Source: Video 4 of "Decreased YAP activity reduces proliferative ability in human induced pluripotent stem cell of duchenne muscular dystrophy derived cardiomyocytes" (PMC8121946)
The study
The authors compare cardiomyocytes made from iPSCs of a healthy person (201B7 line), of a DMD patient lacking DMD exons 48–54, and of the same patient line after CRISPR/Cas9 editing to restore the reading frame. They study YAP, proliferation and the actin cytoskeleton.

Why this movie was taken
It is one of three movies (4, 5, 6) used to compare actin dynamics between the three lines. From the order in the text it should be the healthy control; no label in the frames confirms this. The cell carries LifeAct-TagRFP (red, labels F-actin). Cardiomyocytes were identified by a troponin T-linked EGFP marker, not shown here. Cells were imaged live from about 24 h after seeding on glass-bottom dishes, by confocal microscopy with 1 µm z-slices, stated interval 1 min. Single panel; printed clock runs from 0 to 39 min. Scale bar 10 µm. No drug treatment is stated.

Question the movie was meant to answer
How do the actin structures of this cell behave over time, at its edge and elsewhere, and do they move?

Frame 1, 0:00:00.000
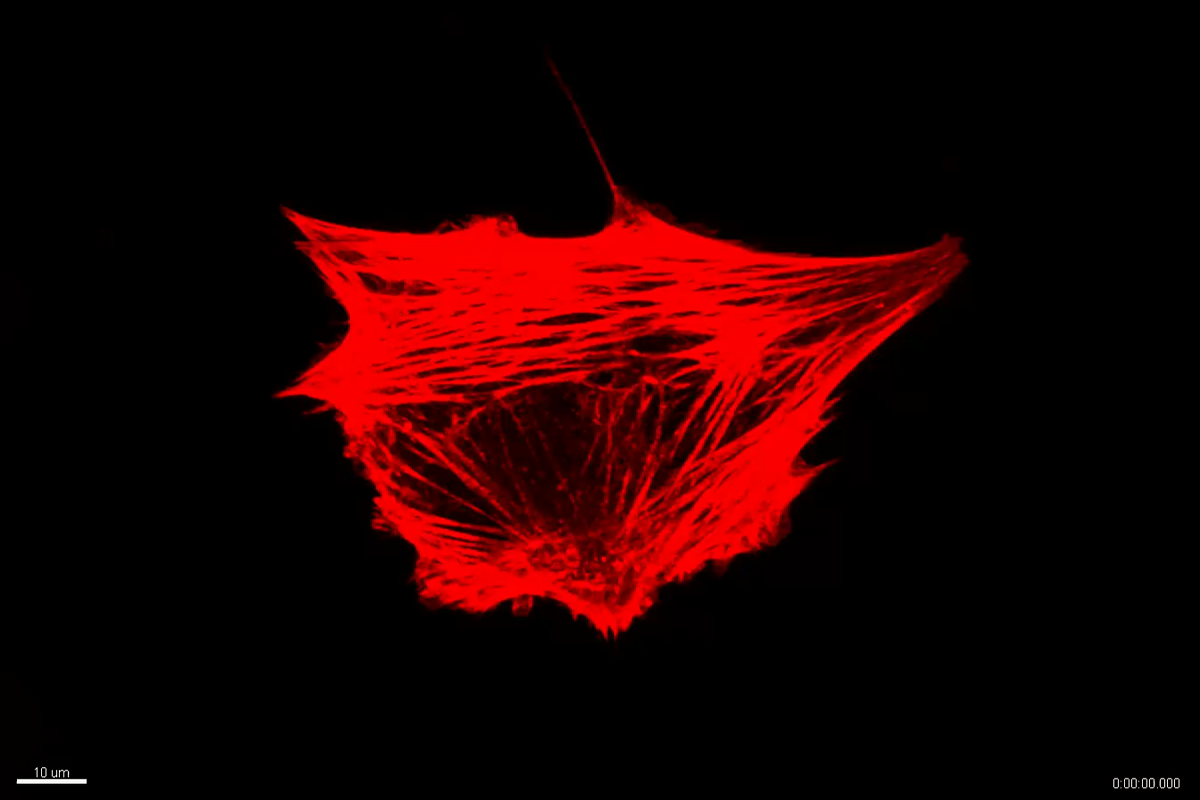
This cell, a cardiomyocyte by its troponin T reporter and presumably the healthy control, is spread and anchored about a day after seeding, with most of its LifeAct-labelled F-actin in tension-bearing bundles. In adherent cells generally, myosin II pulls on such bundles and integrin adhesions hold their ends, while actin polymerisation at the edge drives protrusion. Dystrophin normally ties cortical actin to the membrane dystroglycan complex and laminin, and actin tension promotes nuclear entry of YAP, so losing dystrophin could alter both. The movie asks how far these structures remodel in 39 minutes.

Dense parallel bundles span the cell, nearly 100 µm across, between pointed corners. The margin curves inward between these corners, as expected of a contractile edge held at discrete adhesions. Thinner fibres fan across an actin-poor central area, possibly over or under the nucleus, and converge on the opposite apex, where puncta and small rings cluster. Short spikes and ruffle-like folds fringe the margin around this apex, making it a candidate site of protrusion. A long thin process on the opposite side could be a retraction fibre or a filopodium. Regular sarcomeric striations are not evident, though the saturated signal could hide them. One frame cannot show which structures move.

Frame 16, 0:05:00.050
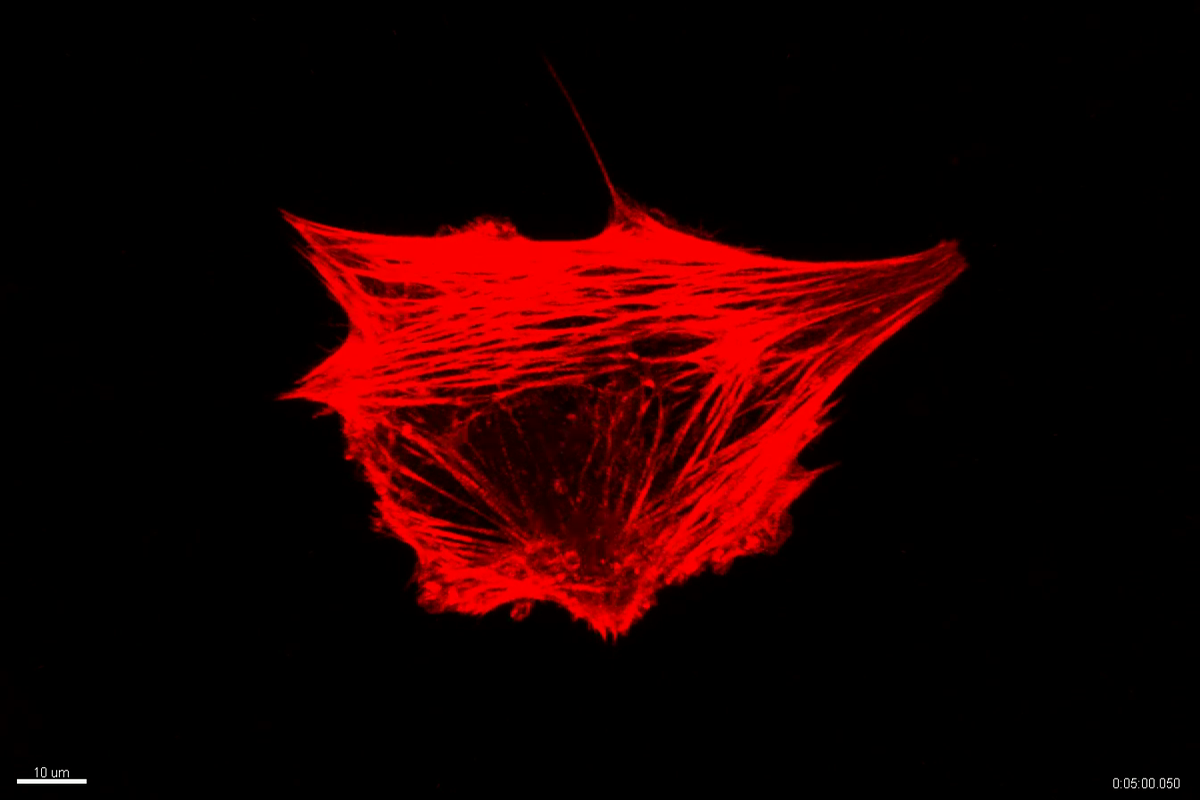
Over these five minutes the cell holds its tension-bearing framework still while actin turns over at its margin. The corners, the inward-curving edges between them and the main parallel bundles keep their positions, so adhesion and pull appear balanced, although one frame a minute cannot resolve beating. The long process also neither extends nor retracts, which argues against an actively growing filopodium.

The ruffles around the apex do remodel: folds along both flanks change outline, and a small protrusion beside the apex rounds into a loop, without net advance of the edge. Local polymerisation, probably Arp2/3-driven, is therefore matched by folding back or disassembly. Just inside, the rings rearrange, and a punctum in the actin-poor area enlarges into a small ring. These could be actin-coated macropinosomes formed from ruffles, but no uptake is seen. The bundles look thinner and more separate mainly because overall signal fades, probably by bleaching, so this is not evidence of disassembly.

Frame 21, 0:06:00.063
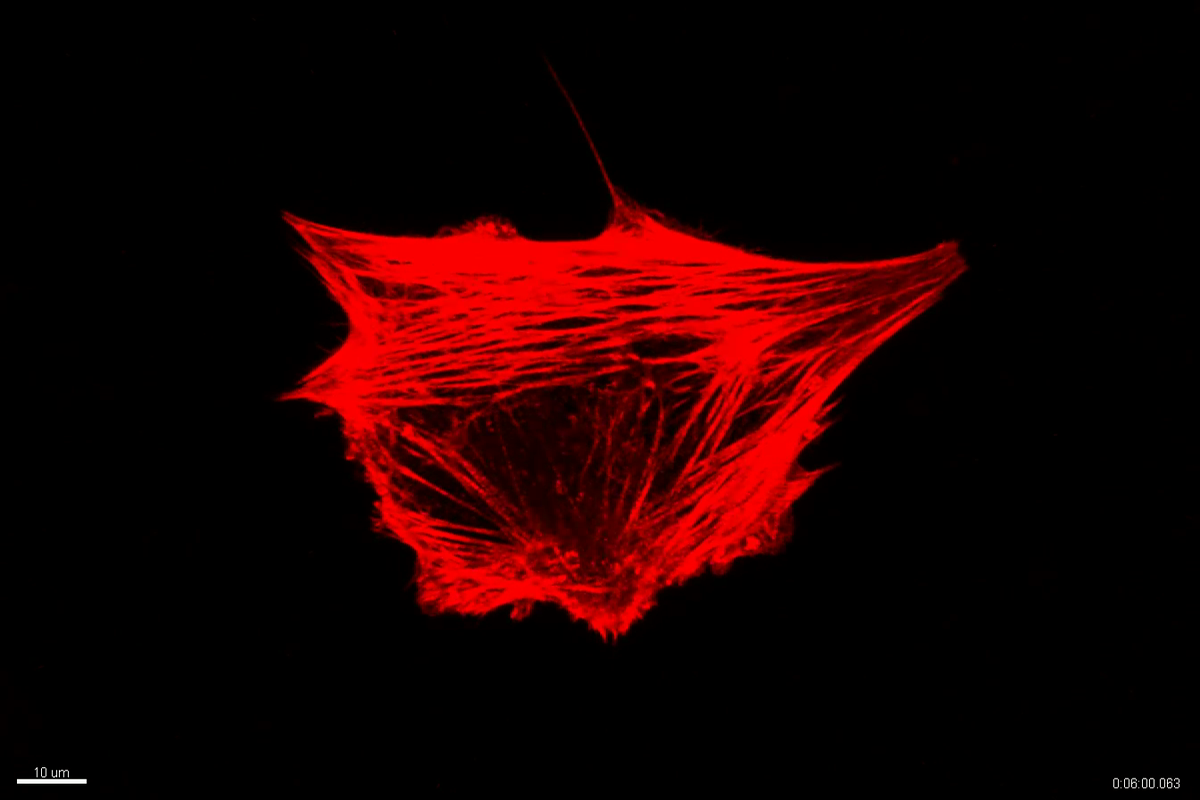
The cell keeps its corners, main bundles and edge in place over this minute, while its small actin structures change shape but mostly survive. The loop beside the apex becomes narrower and less regular, yet its centre stays much dimmer than its wall, so this ruffle has not yet collapsed. On the neighbouring flank, the ring-like fold fills in and becomes a compact, brighter knot, so actin is being gathered there rather than lost. Local polymerisation and folding of a ruffle onto itself could both produce this.

Just inside the apex, the smaller round ring keeps its dark centre, but a thin oblique strand now crosses beside it and partly overlies a larger, fainter ring. The strand lies in line with the oblique fibres that border the actin-poor area, so it is probably the end of one of them, gaining actin or coming into focus. The small ring in the actin-poor area stays irregular. In other cells, macropinosomes shed their actin coats soon after closing. These rings still carry actin, and no vesicle can be followed inward, so uptake is not shown.

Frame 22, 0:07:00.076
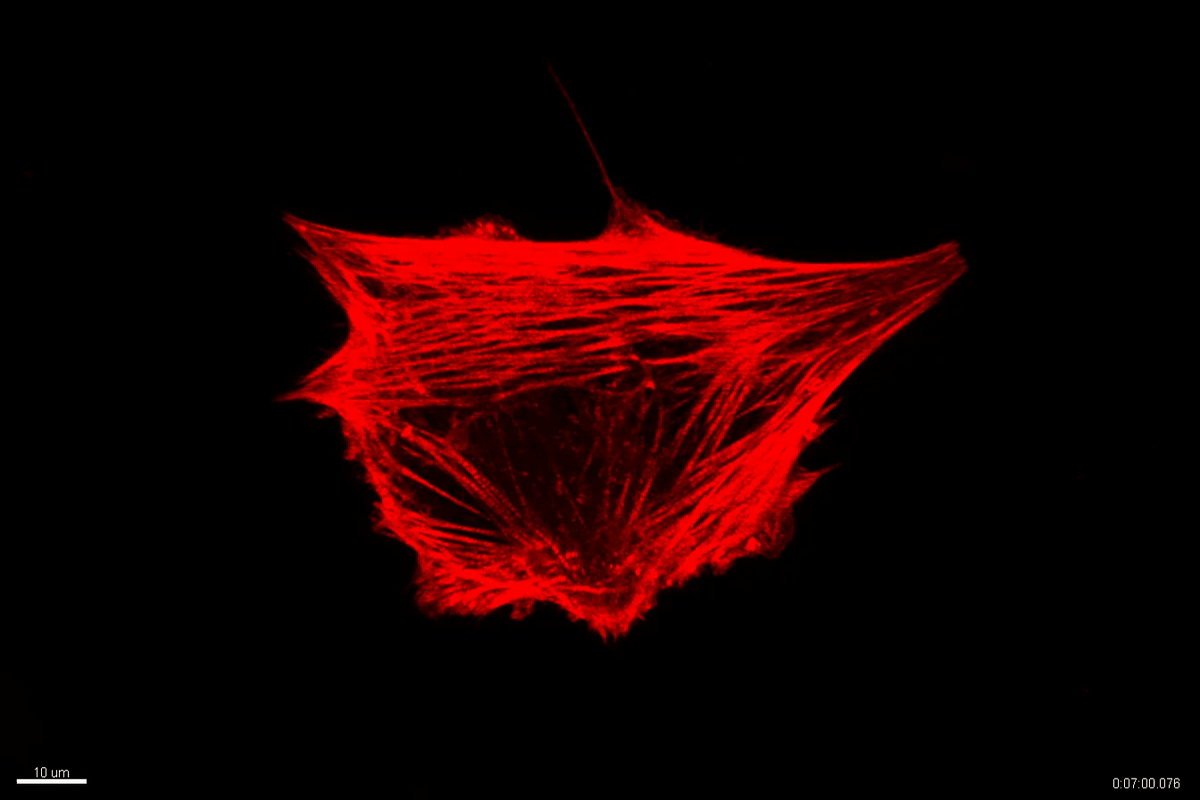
The cell keeps its contractile framework in place, and a different layer of its actin now comes into view. Main bundles dim by about a fifth and the right-hand fan fibres by about a sixth in this one minute, far faster than the preceding fade, while the oblique fibres bordering the actin-poor area sharpen. These opposite changes fit a focal shift better than severing, so the fewer, straighter strands over the central area cannot be read as disassembly. The oblique strand just inside the apex also becomes longer and more continuous, and the loop on the edge dims without advancing.

The sharpened oblique bundle is a partly double row of beads about 0.9 µm apart, which qualifies the earlier note that no striations were evident. In other human iPSC-derived cardiomyocytes, α-actinin-2 is spaced about 0.5 µm apart in muscle stress fibres and about 1.7 µm in sarcomeres (PMC6307863). This spacing therefore falls between the two: too short for typical sarcomeres, and compatible with a precursor or a stress fibre. Pixel sampling could also affect beading on oblique lines, so LifeAct alone cannot identify it.

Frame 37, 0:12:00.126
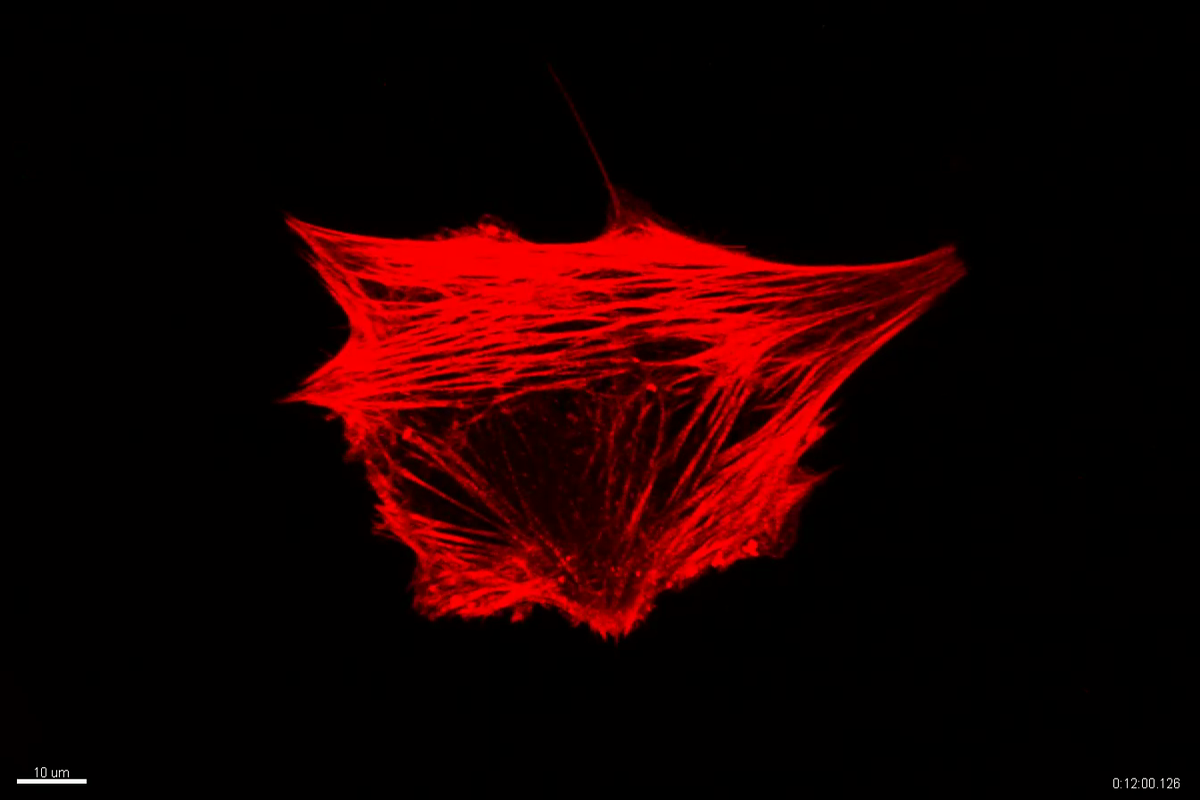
The cell's load-bearing network is back in view and essentially unchanged, while fine actin near the apex and along one margin is being lost. The main bundles regain the brightness they had at 5 to 6 minutes. Fibres converging on the apex become clearer and more continuous again, including the one on the side of the right-hand corner, but it does not exceed its earlier brightness. The beading on the opposite oblique bundle weakens as they recover. Focus returning to the first layer explains this exchange, so it gives no evidence of new bundling or of sarcomere assembly.

Just inside the apex, the strand lying across the converging fibres shortens and is gone by about 12 minutes, the round ring breaks into fragments, and scattered puncta remain. The loop on the edge fills in and shrinks to a compact tuft. The edge does not advance, so this fits ruffles and apical actin being dismantled and recycled, probably with cofilin. The F-actin rim below the lower left corner also becomes about a fifth dimmer, although the main bundles have recovered, which points to real local loss there.

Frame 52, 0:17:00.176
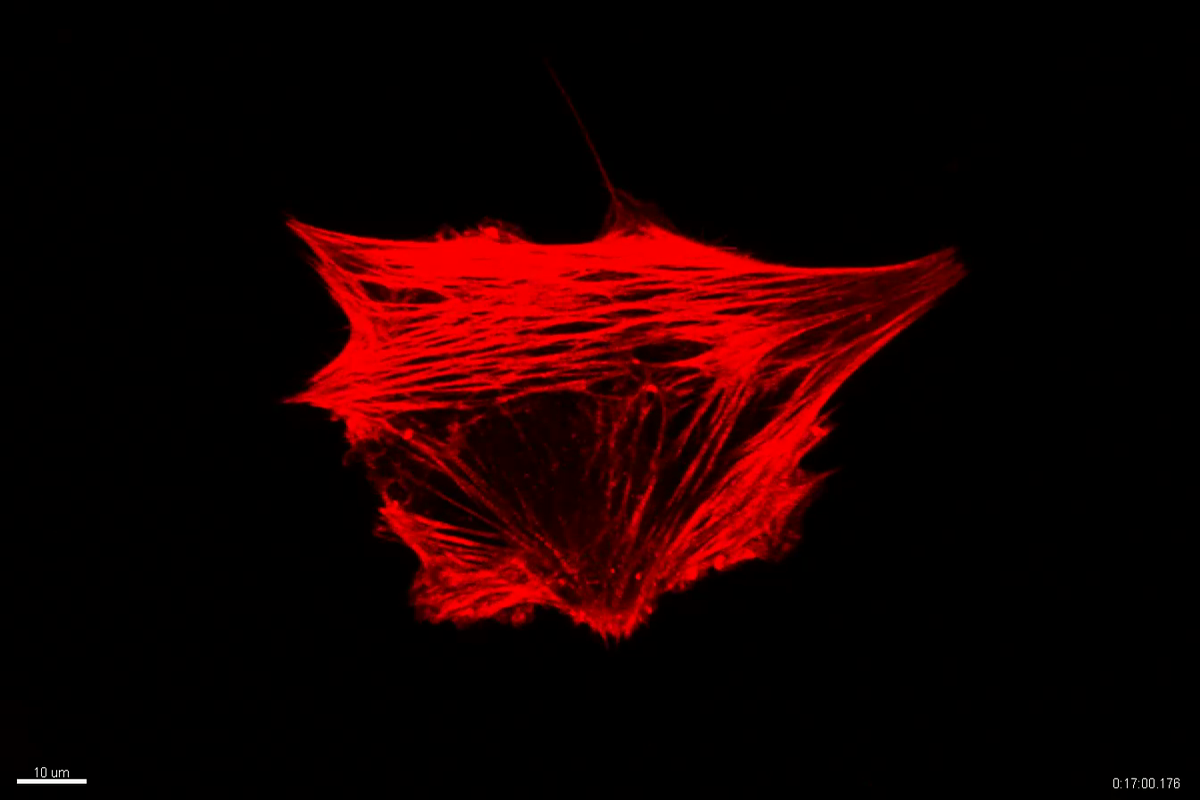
The cell is now dismantling part of its edge: local actin turnover tips into net loss along the margin between the lower left corner and the flank leading to the apex. This stretch began as a nearly continuous F-actin rim. It loses more than half its remaining signal between 12 and 17 minutes, leaving faint curved strands and a ring about 3 µm wide beside the surviving flank. The oblique fibre ending near this stretch fades by about half in the last two minutes, so rim and fibre may be losing a shared anchorage. Main bundles are as bright as at 12 minutes, which argues against bleaching or a focal shift as the cause. Adhesion release with cofilin-driven disassembly could explain it, but neither was imaged. Faint signal still reaches nearly to the old outline, so the cell sheet itself has probably not withdrawn.

The corners, main bundles and long process hold, so the remaining adhesions probably still carry the load. The innermost fibres of the opposite flank begin to fade too, by nearly a fifth. Fine, wispy actin gathers at the border of the actin-poor area nearest the lost rim.

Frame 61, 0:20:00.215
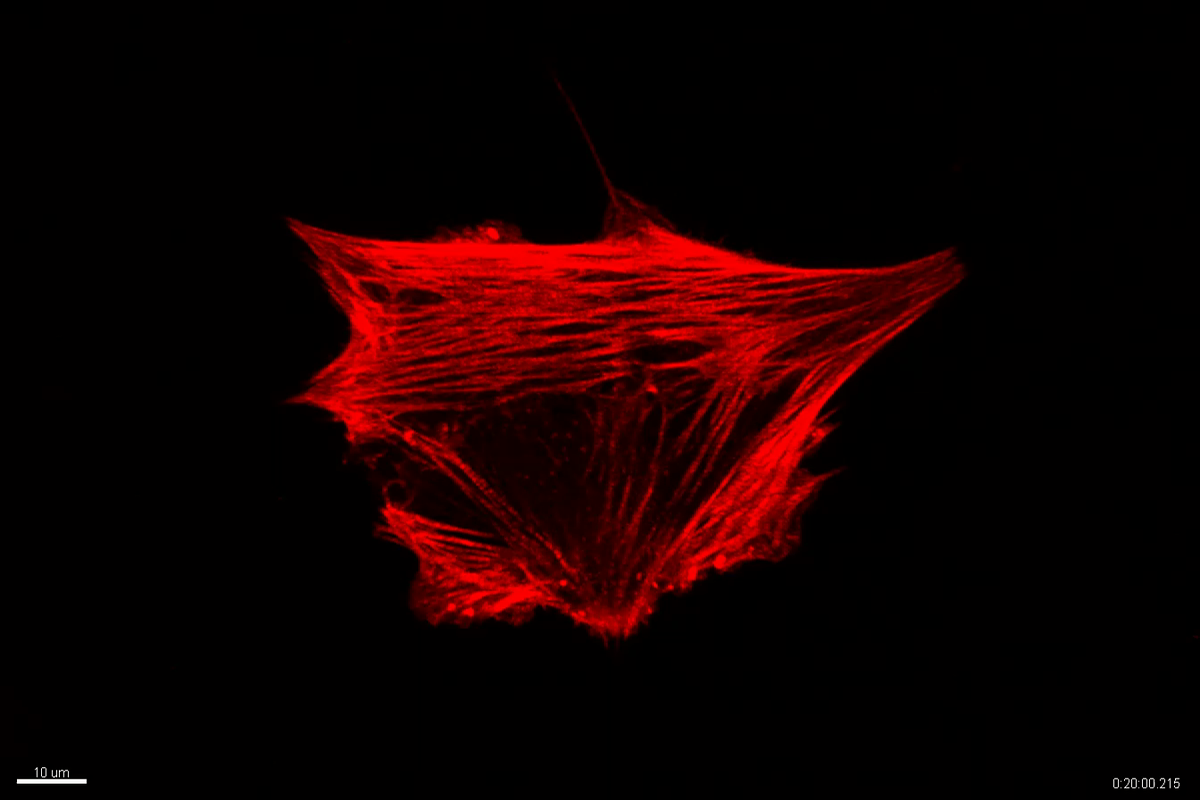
The cell continues to lose the actin of its failing margin, while the beaded bundle beside it comes into view without being newly built. From 17 to 20 minutes the double row of beads along the border of the actin-poor area sharpens, as main bundles dim by about a third. The same exchange occurred near 7 and 15 minutes on the same path, so the bundle was there before the rim was lost. A focal shift explains its sharpening better than reinforcement. It may still carry load that the rim no longer takes, but force was not measured.

The changes that do not follow focus are losses. Rim signal falls by a further two fifths, the oblique fibre that ended there disappears, and its ring persists in the gap. A smooth bundle running alongside the beaded one fades and has slid nearly 1 µm toward the gap since the start, as expected if pull on its two sides were no longer equal. On the opposite side of the cell, the inner border of the flank recedes from the fan fibres. The corners hold, so the cell redistributes and loses internal actin without moving.

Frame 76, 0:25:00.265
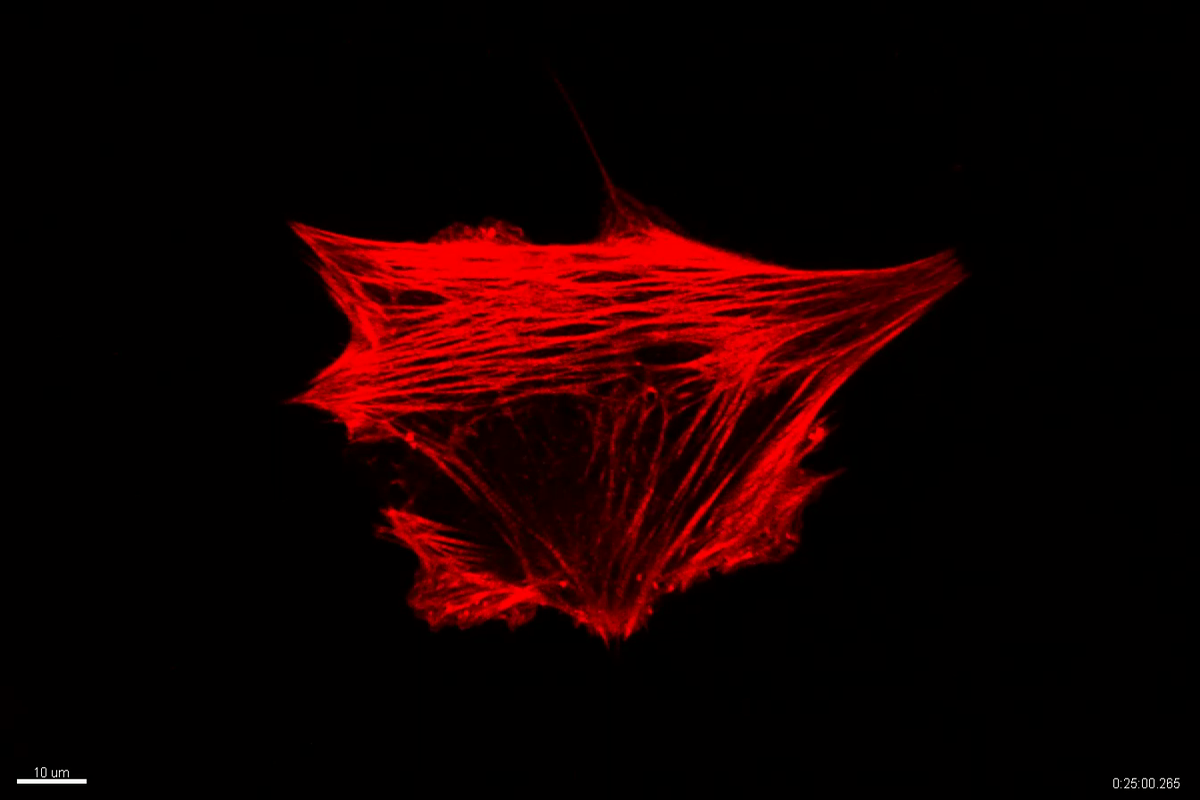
The cell is now separating its fibres as well as losing rim actin. Main bundles and the right-hand fan brighten together from 22 minutes, and the beaded bundle dims without changing course. This is again the pattern of a focal shift, so the bundle has probably not come apart. The smooth bundle beside it does change: it moves farther toward the gap, bows outward, and its apical end now joins the flank beside the lost margin, away from the beaded bundle. Its former neighbours on the gap side have gone, so unbalanced myosin pull or a lost attachment could let it bend.

Both flanks are losing internal fibres. The inner strip of the opposite flank dims by nearly a third even as the main bundles recover, leaving a widening dark band beside the fan and isolating one long straight fibre. The inner fibres of the flank beside the lost margin also thin. Bleaching cannot account for loss that coincides with brighter bundles. The lens-shaped gap among the main bundles, present from the start, keeps its shape. The ring in the rim gap opens after 23 minutes and the gap stays unfilled, with no net migration.

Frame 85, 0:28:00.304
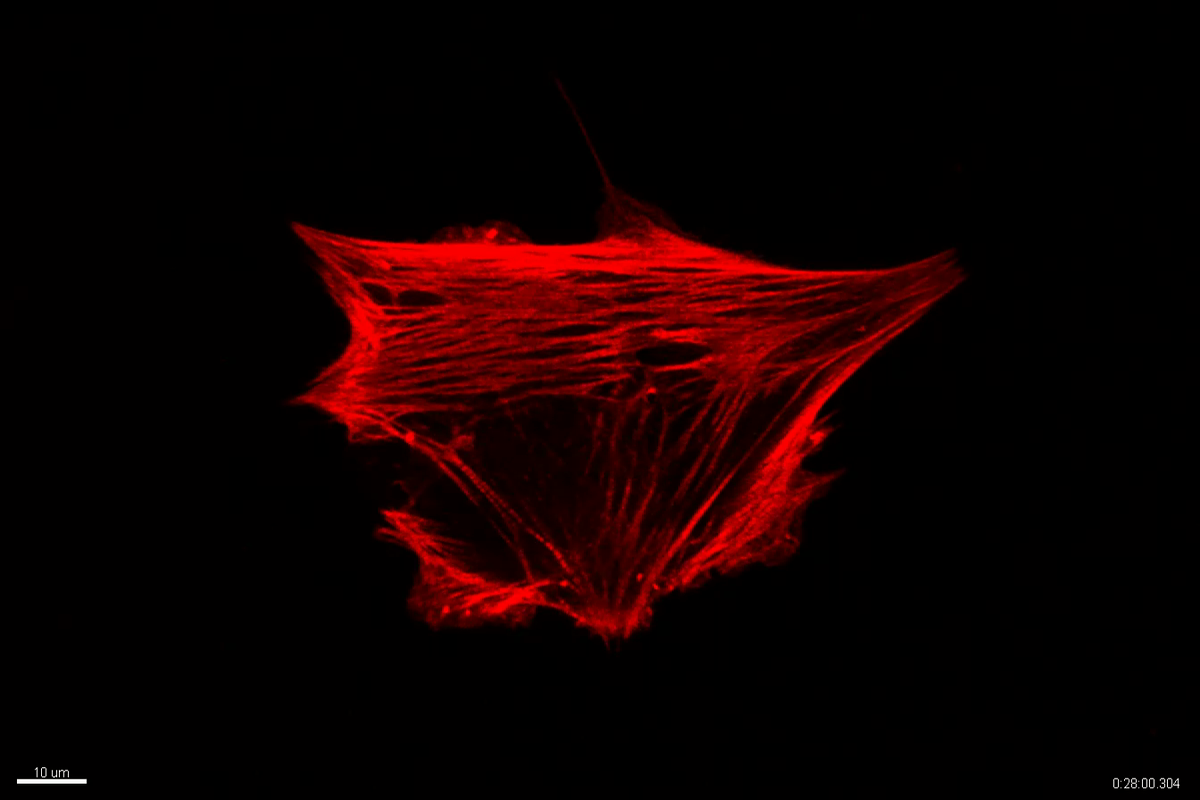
The cell is now stripping fibres from the inner parts of both apical flanks while its contractile framework stays in place. Compared with 20 minutes, when focus was similar, the main bundles are only about a seventh dimmer. The innermost fibres of the flank beside the lost margin, however, have lost about 70% of their signal and those of the opposite flank about half. On the first side the parallel fibres shorten and thin from the gap inward. On the other, a single straight fibre stands alone between the fan and the receding flank. Loss of adhesion or tension would favour such disassembly, but light damage could contribute.

Between 26 and 28 minutes the beaded bundle sharpens again along the same path, with beads about 0.9 µm apart, while the fan and main bundles dim. This is the recurring focal exchange, and the recurring beads favour a real periodic actomyosin structure, either sarcomere precursor or stress fibre. Wispy strands at the bundle's upper end gather into a small clump, perhaps pulled together by myosin. The rim gap stays unfilled while the corners and long process hold, so the cell remains anchored without migrating.

